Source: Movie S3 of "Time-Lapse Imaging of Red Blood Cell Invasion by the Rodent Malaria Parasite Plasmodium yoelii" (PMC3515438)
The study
The authors set up live imaging of blood-stage malaria parasites and red blood cells (RBCs) in vitro, and compare two lines of the rodent parasite P. yoelii with the human parasite P. falciparum.

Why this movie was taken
It is the P. falciparum (3D7 line) recording, for comparison with the P. yoelii movies. Cultured, synchronised parasites were grown to the schizont stage in human RBCs and filmed at 0.25% RBC concentration at 37°C. No drug or antibody is mentioned for this recording. It is a single panel in transmitted light (DIC, 63x oil objective), with no fluorescent marker. The infected cell near the centre at the start is a segmented schizont, containing individual parasites (merozoites); the dark body in it is haemozoin. Images were captured every 0.1 s, but the movie file was edited, so frame spacing may differ; use the clock in seconds at top left where it is printed (630 sec in the last frame). Scale bar 5 µm.

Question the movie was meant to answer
What happens over time to the infected cell, the merozoites and the surrounding RBCs, including any change in their shape, position or contacts, and when?

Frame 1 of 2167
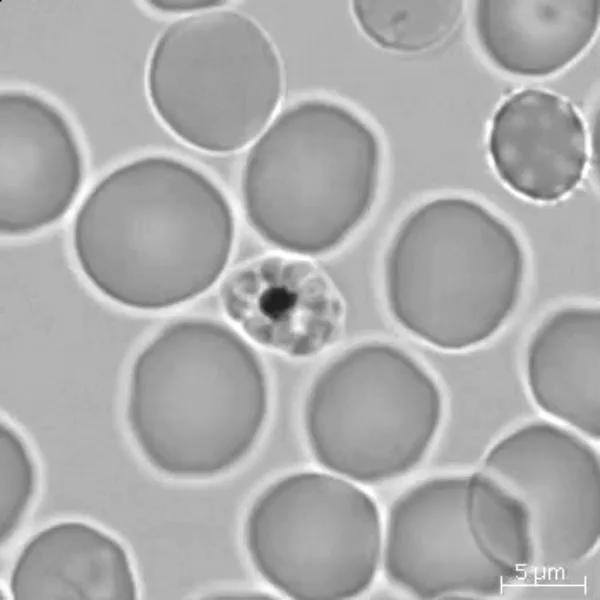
A segmented *P. falciparum* schizont sits at the end of its roughly two-day cycle inside a human red cell, intact and apparently close to release. Its merozoites are packed as rounded and wedge-shaped units around one compact haemozoin body, the crystallised haem left from digested haemoglobin. The host cell looks pale between them, consistent with most of its haemoglobin having been consumed, and its slightly lumpy outline suggests that the merozoites press against the membrane.

In other work, egress follows a calcium- and cGMP-driven kinase and protease cascade that breaks down the parasitophorous vacuole, then the red cell skeleton and membrane. Freed merozoites stay invasive for only minutes. They attach, often deforming the target, reorient their apical end, form a tight junction and drive themselves in by actomyosin; the invaded cell frequently turns spiky afterwards (echinocytosis).

The recording tests when these steps occur and how the neighbours respond. Several smooth, round red cells touch or nearly touch the schizont, so released merozoites would have targets within a micrometre or two. One more distant cell is already small and spiculated, so echinocytosis there predates any release from this schizont. A few other cells contain faint internal structures, possibly younger parasites.

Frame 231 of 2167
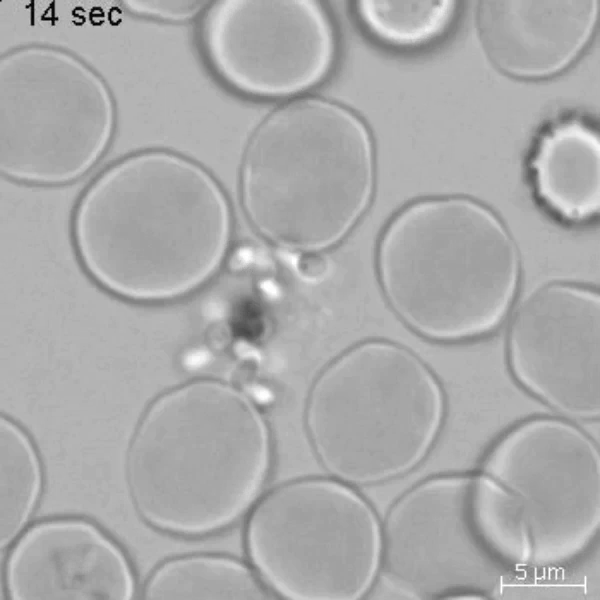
The schizont has ruptured and released its merozoites, so egress is under way. Before release the infected cell drew in from about 7 to 5–6 µm and rounded up, its smooth outline giving way to sharply separated, shifting merozoites around the haemozoin. This fits vacuole breakdown and loosening of the host skeleton, although neither membrane is resolved here. Release itself was abrupt: the cluster was still compact at 0 s on the clock and open at 1 s. By 14 s, individual merozoites lie scattered within a few micrometres of the haemozoin, which stays behind, probably in the residual body.

Dispersal has therefore been short-range, and several merozoites already lie against or beside the nearest red cells above, left and below. Those cells show at most a shallow dip beside a merozoite around 8–9 s and no entry. The lower-left neighbour moves away by nearly 3 µm between 0 and 14 s while the cell beside it stays put. Release may have pushed it, but it had also wandered before rupture, so drift remains possible. A focus change reverses cell-edge contrast and brightens merozoites.

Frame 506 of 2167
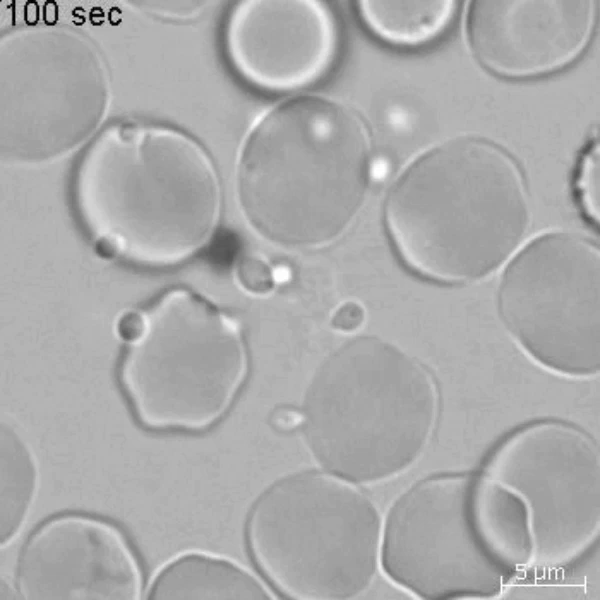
One merozoite has most likely entered the lower-left red cell. That cell, smooth at 14 s, folds strongly under several merozoites from about 19 to 43 s. One settles at its right margin by about 38 s and sits in a cup of membrane. Its exposed part is 0.8–0.9 µm across until 49 s, about 0.6 µm at 52–57 s and about 0.4–0.5 µm at 65–70 s. The last knob vanishes by 75 s, just after the cell buckles sharply beside it at 71–72 s. A body that shrinks at a fixed, pinched point fits penetration through a tight junction, here over roughly 25–35 s; other work finds a mean of 10–11 s [PMC4344246]. The junction and internalised body are not resolved, so movement out of focus remains possible.

The cell relaxes by 77–86 s, folds under other merozoites around 88–94 s and is scalloped by 97–100 s. Starting some 20–25 s after the knob vanished, this fits early echinocytosis.

Other neighbours only deform. The lower central cell buckles at about 85–93 s and is smooth by 97–100 s, with a merozoite at its edge. The upper-left cell creases beside attached merozoites at 97–100 s. These reversible bends fit pre-invasion deformation driven by adhesins and the parasite's actomyosin motor. The haemozoin has lodged against the upper-left cell, probably by drift and sticking.

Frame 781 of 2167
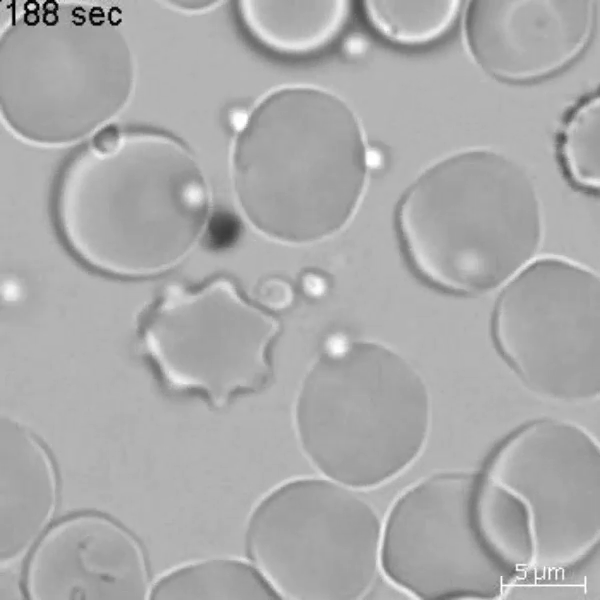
The lower-left red cell is turning into an echinocyte, as expected if a merozoite entered it at about 38–75 s. The change is not steady: its outline softens around 144 s, then forms regular points by 159 s and well-defined spikes all round by 188 s. Spikes away from any visible merozoite suggest a whole-cell response, probably calcium entry or altered membrane and skeleton balance after apical secretion. Spiculation alone does not prove entry, because in other work merozoites that discharge rhoptries but cannot invade also cause it [PMC4344246]. Merozoites cross its face and gather at its lower edge at 116–130 s, and two appear to have come free by 144 s. No parasite is yet resolved inside.

Deformation continues elsewhere without entry. The upper-left cell loses its edge crease by 116 s, but its face folds strongly around a merozoite at about 119–124 s before smoothing. Another merozoite on that face crosses the cell edge and lies outside by about 167 s, so it had only lain over the cell; one remains wedged against the next cell. A merozoite reaches the upper central cell's left edge at about 168 s and buckles it at 176–177 s, and the cell is smooth again by about 181 s. Some merozoites can therefore still bend red cells about three minutes after egress, but bending alone does not trigger spiculation.

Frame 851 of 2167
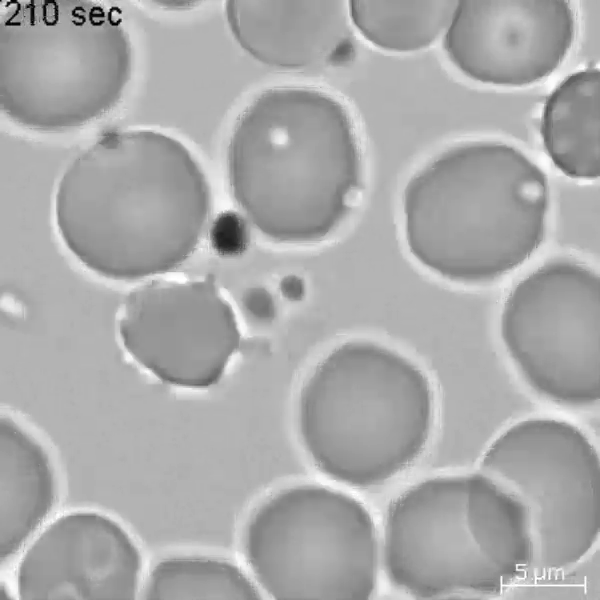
The attacked red cell is progressing from a broadly spiked echinocyte toward a rounder, more compact form. It tightens from about 8 to 7 µm across, and its large points become short, fine projections around a rounded body. The change is clear by 200–207 s, before the abrupt focus shift at 210 s. Continuing calcium entry with salt and water loss, or imbalance between membrane leaflets, could drive it. A faint internal patch at 204–207 s might be the parasite that apparently entered earlier, though it is too indistinct to identify. The cell also comes to lie against the smooth upper-left neighbour.

Elsewhere, merozoite contacts are loose and reversible. One leaves the lower central cell by 204 s, and that cell stays round. Others seem to shift between the right-hand cells, while one lingers at the upper central cell's edge without bending it. The merozoite overlying the upper-left cell beside the haemozoin is still there at 205 s and gone by 207 s, leaving that cell smooth. This suggests weak adhesion without a tight junction, possibly reflecting waning invasiveness.

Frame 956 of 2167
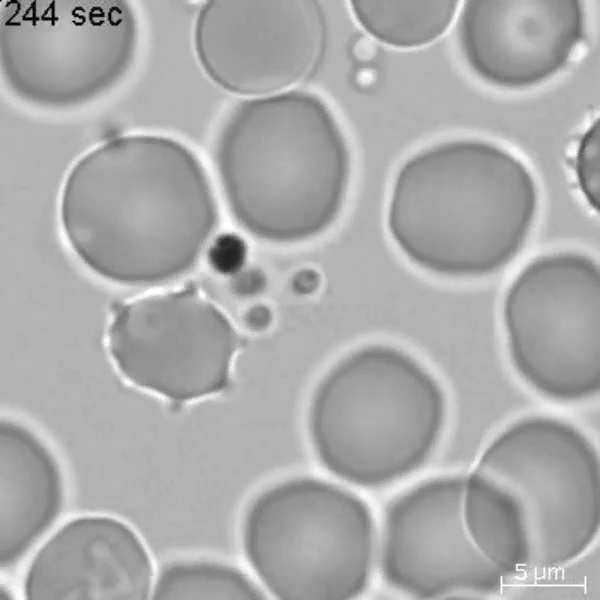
The released merozoites are mostly failing to hold on to red cells about four minutes after egress. On the right-hand smooth cell, one moves from the cell's face to its edge beside the older spiculated cell and keeps a small notch there from about 211 to 226 s. It has lifted off by 227 s, the edge is smooth again, and no merozoite remains there by 244 s. The upper central cell also loses both of its visible merozoites by 222 s and stays smooth; one on its face could have gone out of focus, but nothing suggests entry. Such temporary contacts, even one that dents the membrane for some 15 s, fit reversible adhesion without a tight junction. Three merozoites remain free near the haemozoin, shifting as if by diffusion.

The attacked echinocyte narrows until about 233 s, then broadens to nearly 8 µm with distinct, widely spaced spikes by 244 s, so compaction is not steady: its shape fluctuates, or it is tilting. A faint rounded patch inside adds support for a parasite there after the probable entry at 38–75 s, but a surface fold could look similar.

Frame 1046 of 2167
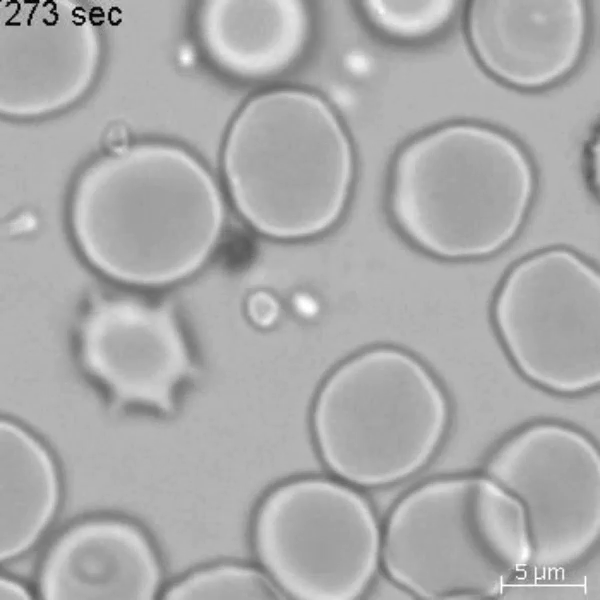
The attacked red cell remains an echinocyte, with a stronger case that it carries a parasite. The rounded patch, about 1.5 µm across, stays in the same upper-left part of the cell from 244 to 269 s while the spikes around it change, which fits an internalised merozoite better than a passing surface fold. It also follows the apparent penetration at this cell's margin at 38–75 s, although the body was not followed continuously from that point to here. The spikes look longer and the body smaller at 273 s, but focus shifted then.

Other merozoites stay outside. One holds to the upper edge of the upper-left cell throughout with little deformation, so adhesion can last without progressing to entry. Another lies over the upper central cell at 269 s but is no longer there at 273 s. Near the haemozoin, one of the three free merozoites drifts up to it by 264 s, probably by diffusion or flow.

In the older infected cell at lower left, the internal parasite changes outline between 244 and 264 s, suggesting amoeboid movement of a young trophozoite, though tilt could contribute.

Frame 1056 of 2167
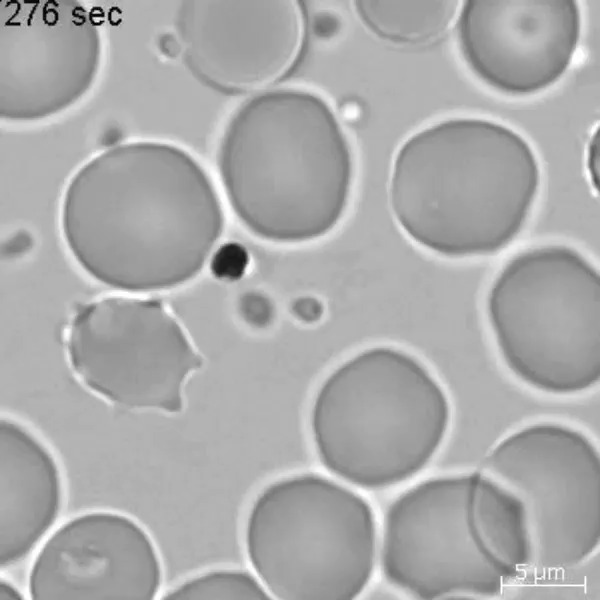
The system hardly changes over these three seconds. A refocus accounts for most of the apparent reshaping, but it gives a useful check at another depth. The attacked cell remains an echinocyte: at 276 s its body again looks about 7–8 µm across with fewer, uneven points, so its smaller body and longer spikes at 273 s were largely a focal effect rather than shrinkage. The pale upper-left patch reappears at 276 s where it lay before, which keeps an internalised merozoite plausible, although a parasite on the surface or a membrane fold is not excluded.

The merozoite on the upper-left red cell stays attached through the refocus, and that cell remains smooth. Another merozoite lies against the upper central cell's right shoulder by 275–276 s without bending it, again weak contact without visible invasion. The two free merozoites beside the haemozoin stay about 3 µm apart, apparently at different heights. In the older infected cell, the parasite's irregular outline changes with focus, weakening my suggestion of amoeboid movement.

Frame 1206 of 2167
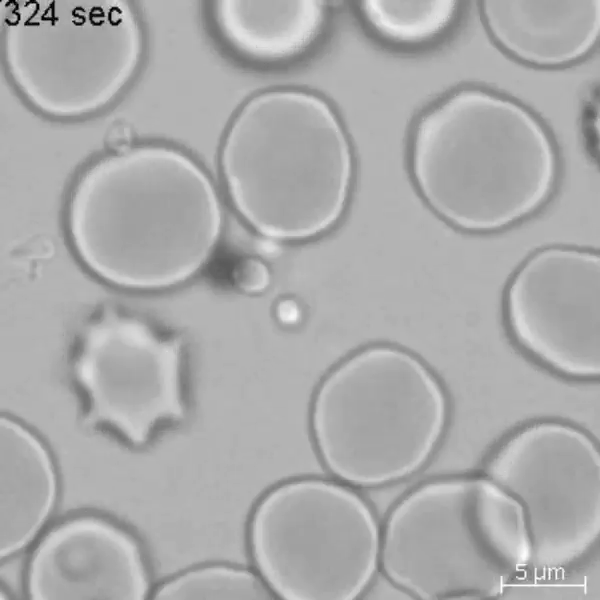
The attacked red cell remains an echinocyte, and evidence that it carries a parasite is now much stronger. When focus reaches its level at 284–292 s, the upper-left patch resolves into a sharply bounded, round body about 1.5 µm across, wholly within the cell outline. Together with the merozoite that appeared to sink through this cell's margin at 38–75 s, this makes a recently internalised parasite in its vacuole the best reading, although one lying on the upper surface would look similar in projection. The cell keeps its spikes, with no sign of recovery, and by 324 s it has separated from the smooth upper-left neighbour.

Elsewhere, adhesion is still unproductive. The upper central cell's merozoite shifts onto its face at 292 s and beyond its edge at 299 s. One appears at its lower edge from 308 s, possibly the same parasite, without invasion. The upper-left merozoite stays attached, while a free one moves around the haemozoin and settles against it, probably passively.

In the older infected cell, the parasite rounds up between 299 and 316 s at similar focus, again suggesting amoeboid movement.

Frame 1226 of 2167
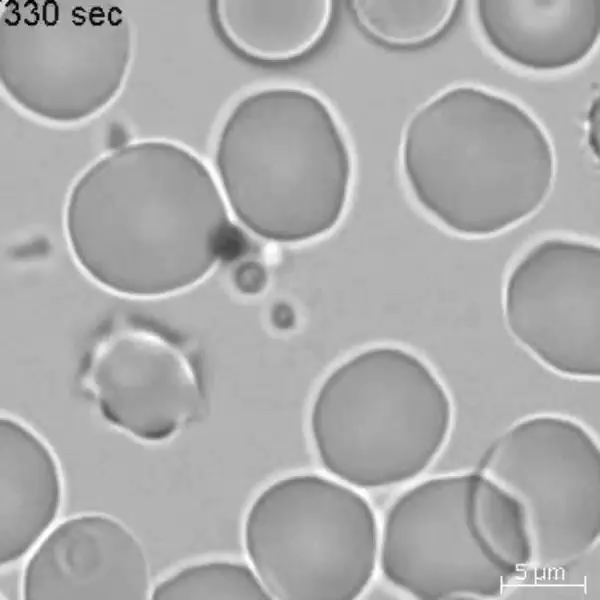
The system is nearly static over these six seconds, and most of the apparent reshaping comes from a refocus between 327 and 330 s. The attacked red cell is still an echinocyte at the new depth: its body looks rounder and its points shorter and uneven, but the spikes persist all around, so this is not recovery. The suspected parasite is not distinctly outlined in this plane, which neither confirms nor excludes entry.

The merozoite on the upper-left cell stays attached without indenting it. At 325–326 s it looks pear-shaped, with its narrower end apparently pointing away from the cell. Because the apical invasion organelles lie at the narrow end, it may have adhered without reorienting, which would explain the lack of a junction, though its outline varies with focus. The parasites around the haemozoin hold their places, and the one at the upper central cell's lower edge causes no deformation.

In the older infected cell, the new focus resolves a ring-like outline, supporting a ring or young trophozoite.

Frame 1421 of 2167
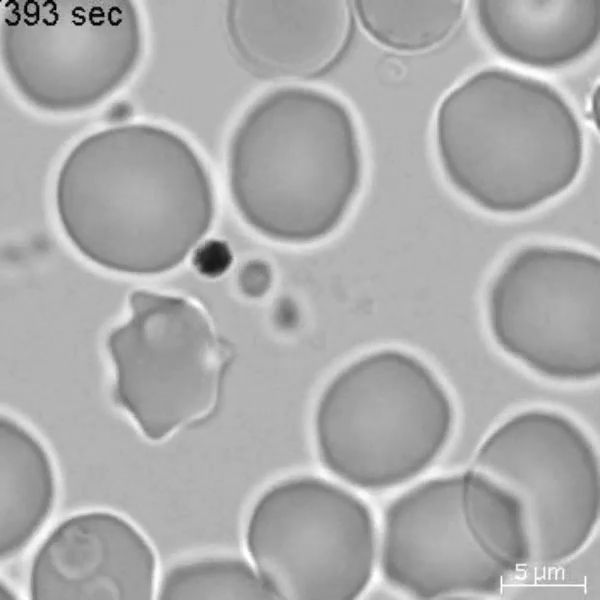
The attacked red cell very probably carries a newly internalised parasite about six and a half minutes after egress and some five minutes after the apparent entry. The round body is sharply outlined at 340 s and stays inside the upper part of the cell through 393 s, even as the cell around it changes shape. That persistence fits a parasite in its vacuole better than a membrane fold. The cell remains an echinocyte, but its fairly even points at 340 s become fewer and broader, and its right side smooths as it elongates by 393 s. The outline as a whole has not become rounder between 348 and 386 s, so this is redistribution of membrane tension or rotation rather than recovery.

Elsewhere contacts remain unproductive. A merozoite shifts between the upper central cell's edge and face, then stays beside it until 382 s and is gone from there by 393 s, leaving the cell smooth. The merozoite on the upper-left cell still holds without entering.

In the older infected cell, the upper parasite changes from squarish to lobed at 350–361 s, suggesting amoeboid movement. A second rounded profile is clear below it by about 377–381 s and remains at 393 s, so a double infection is likely.

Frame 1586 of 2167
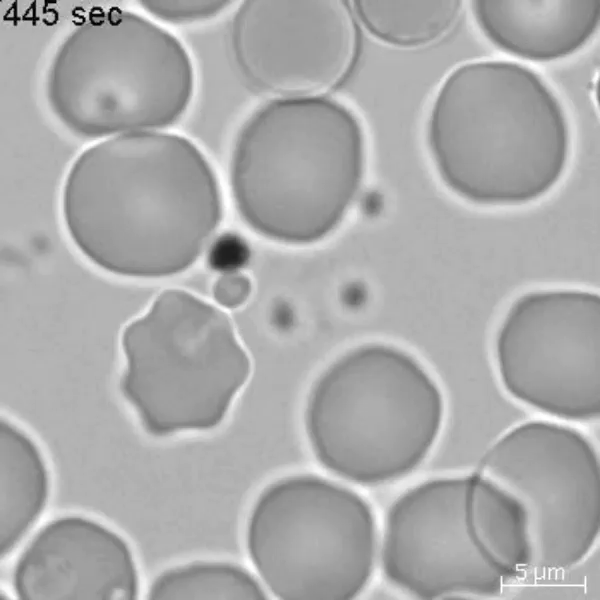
The parasite inside the attacked red cell is probably starting to change shape about seven and a half minutes after egress. Its body is rounded at 401–410 s, gains a bright arm toward a neighbouring spike by 419–437 s, and is irregular by 445 s while a rounded core persists. In other work, young *P. falciparum* parasites can become amoeboid as early as five minutes after invasion [PMC12116788], and about six have passed since the apparent entry here; rotation or a fold could still contribute. The cell is still an echinocyte, but its spikes become broader, shallower scallops and its outline fills about 93% of its envelope at 412–425 s, against 90% at 386–399 s. This is probably early relaxation.

The merozoite on the upper-left cell holds there until 419 s. The neighbouring cell above then drifts in, and by 427 s the merozoite overlies that cell instead, suggesting passive transfer between hosts. A pale surround could mark a shallow dimple or just an optical halo; entry is not visible. Another parasite touches the upper-right cell at about 409–416 s, drifts free, and reaches the upper central cell's edge by 445 s without deforming it.

The older cell's upper parasite changes from round to lobed between 410 and 419 s, again consistent with amoeboid movement.

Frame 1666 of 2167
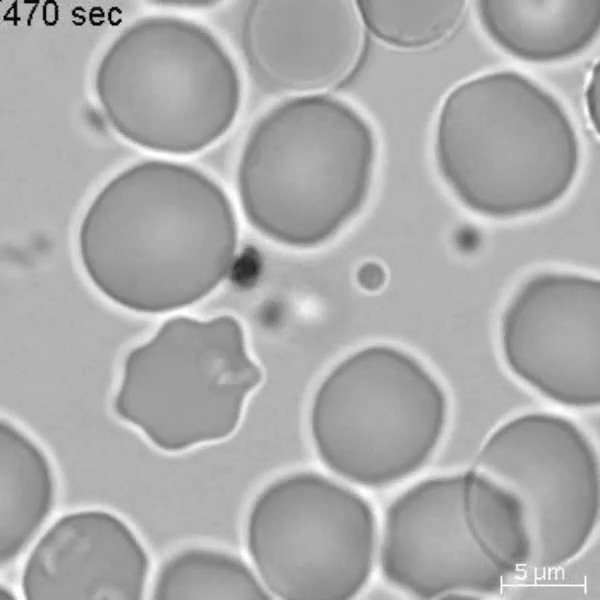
The attacked red cell remains an echinocyte but keeps the shallower outline it gained by 445 s: individual points deepen and flatten, while the outline fills about 94–95% of its envelope at 450–463 s. Partial relaxation is therefore holding rather than reversing. The internal feature shifts from near the top toward the right margin, probably as the cell turns, and by 470 s it forms bright streaks converging on a spike there. A young parasite spreading near the membrane is the likeliest explanation, because the streaks grew from the persistent round body; a surface crease could add to them.

The merozoite over the uppermost-left cell had not entered: it sits within the outline at 454 s, reaches the edge by 463 s and lies outside it by 470 s, mostly because the cell shifts and perhaps rolls past it. The membrane creases briefly beside it at about 459–467 s, which fits catching on a fixed body as well as merozoite activity. The cell ends smooth, confirming superficial contact nearly eight minutes after egress. The upper central cell's merozoite has left by 450 s; probably the same one touches the upper-right cell briefly, then floats free. Another separates from the haemozoin by 454 s, so that association was also reversible.

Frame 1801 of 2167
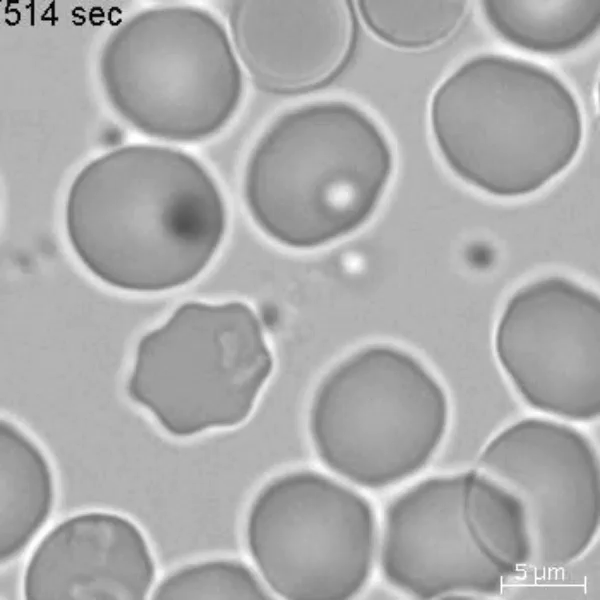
The leftover haemozoin and the remaining merozoites are still being carried among the red cells, with no new invasion more than eight minutes after egress. The haemozoin stays at the upper-left cell's margin until 492 s, then slides over or under its face by 500–514 s. It blurs while the cell outline stays sharp, so it lies at another height; the smooth cell has not engulfed it.

A merozoite beside the haemozoin at 486 s reaches the upper central cell's lower edge at 492 s and overlaps its face by 500 s. It shifts back toward the edge at 506 s and inward again by 514 s. Its mobility, defocused brightness and the undisturbed cell outline argue for loose contact or mere overlap rather than entry. A third body hardly moves and is probably stuck to the chamber; the echinocyte drifts against it, so its shoulder position by 500 s is not a new attack.

The echinocyte keeps its scallops, shallower by 514 s. Its internal streaks open into an irregular loop at 506–514 s with little turning of the cell, which favours a young amoeboid parasite over a crease, though a membrane fold remains possible.

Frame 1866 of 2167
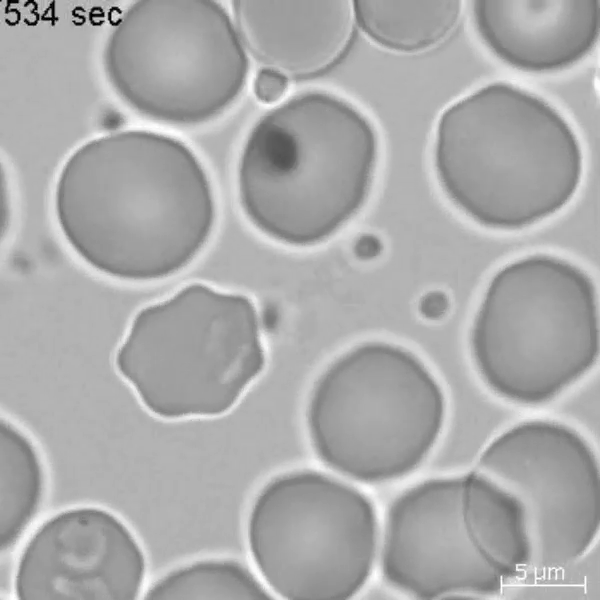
The free merozoites are still wandering without invading nearly nine minutes after egress. The one over the upper central cell crosses its face, reaches the upper edge by 528 s and lies outside, between three cells, by 534 s, confirming overlap or loose contact rather than entry. A second touches that cell's lower edge at 524 s and leaves, while a third briefly touches the right-hand cell and then approaches the lower central cell. None triggers spiculation. Their bright-to-dark changes fit movement through different heights, probably by diffusion and flow.

The haemozoin leaves the upper-left cell at 518–521 s and passes over or under the upper central cell by 528 s, so its earlier sticking was reversible.

The echinocyte stays scalloped but holds its shallower outline, beside the immobile body at its shoulder. Its internal loop narrows back to two streaks while the cell turns little, a change of form that a spreading amoeboid parasite explains more easily than a fixed fold, though depth could contribute. In the older infected cell, two internal profiles become clearer, one ring-like, which favours a double infection over one lobed parasite.

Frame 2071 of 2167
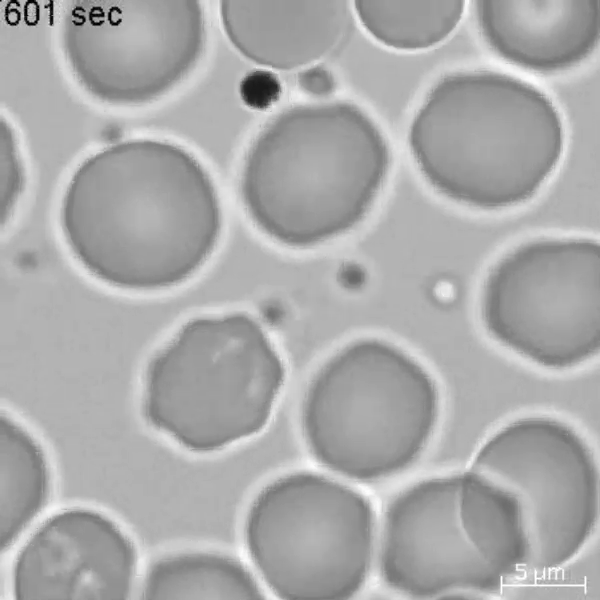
The attacked red cell is slowly recovering its smooth shape, while the merozoites still outside invade nothing about ten minutes after egress. The echinocyte's outline fills about 96% of its envelope at 540 s and 97–98% by 577–590 s, against 99% in smooth neighbours, so its scallops are shallow although still present. Its internal streaks persist but rearrange into two bars that change angle and length, consistent with a young amoeboid parasite as well as some turning.

One merozoite lingers among the three upper cells throughout without denting or entering any. Another comes against the lower central cell at 556 s, and others reach the upper-right cell at 578 s and the right-hand cell at 590 s. All of these cells stay smooth, consistent with lost invasiveness, although the parasites' fitness is not measured. The merozoite at the echinocyte's shoulder stays in place while that cell shifts by roughly 2 µm, so it is probably stuck to the chamber surface. The haemozoin drifts free and comes beside the lingering merozoite by 590 s.

In the older infected cell, the upper ring stretches into an elongated and then irregular form at 546–590 s. The lower profile stays near the field edge and touches it at times, so two amoeboid parasites remain likelier than one.

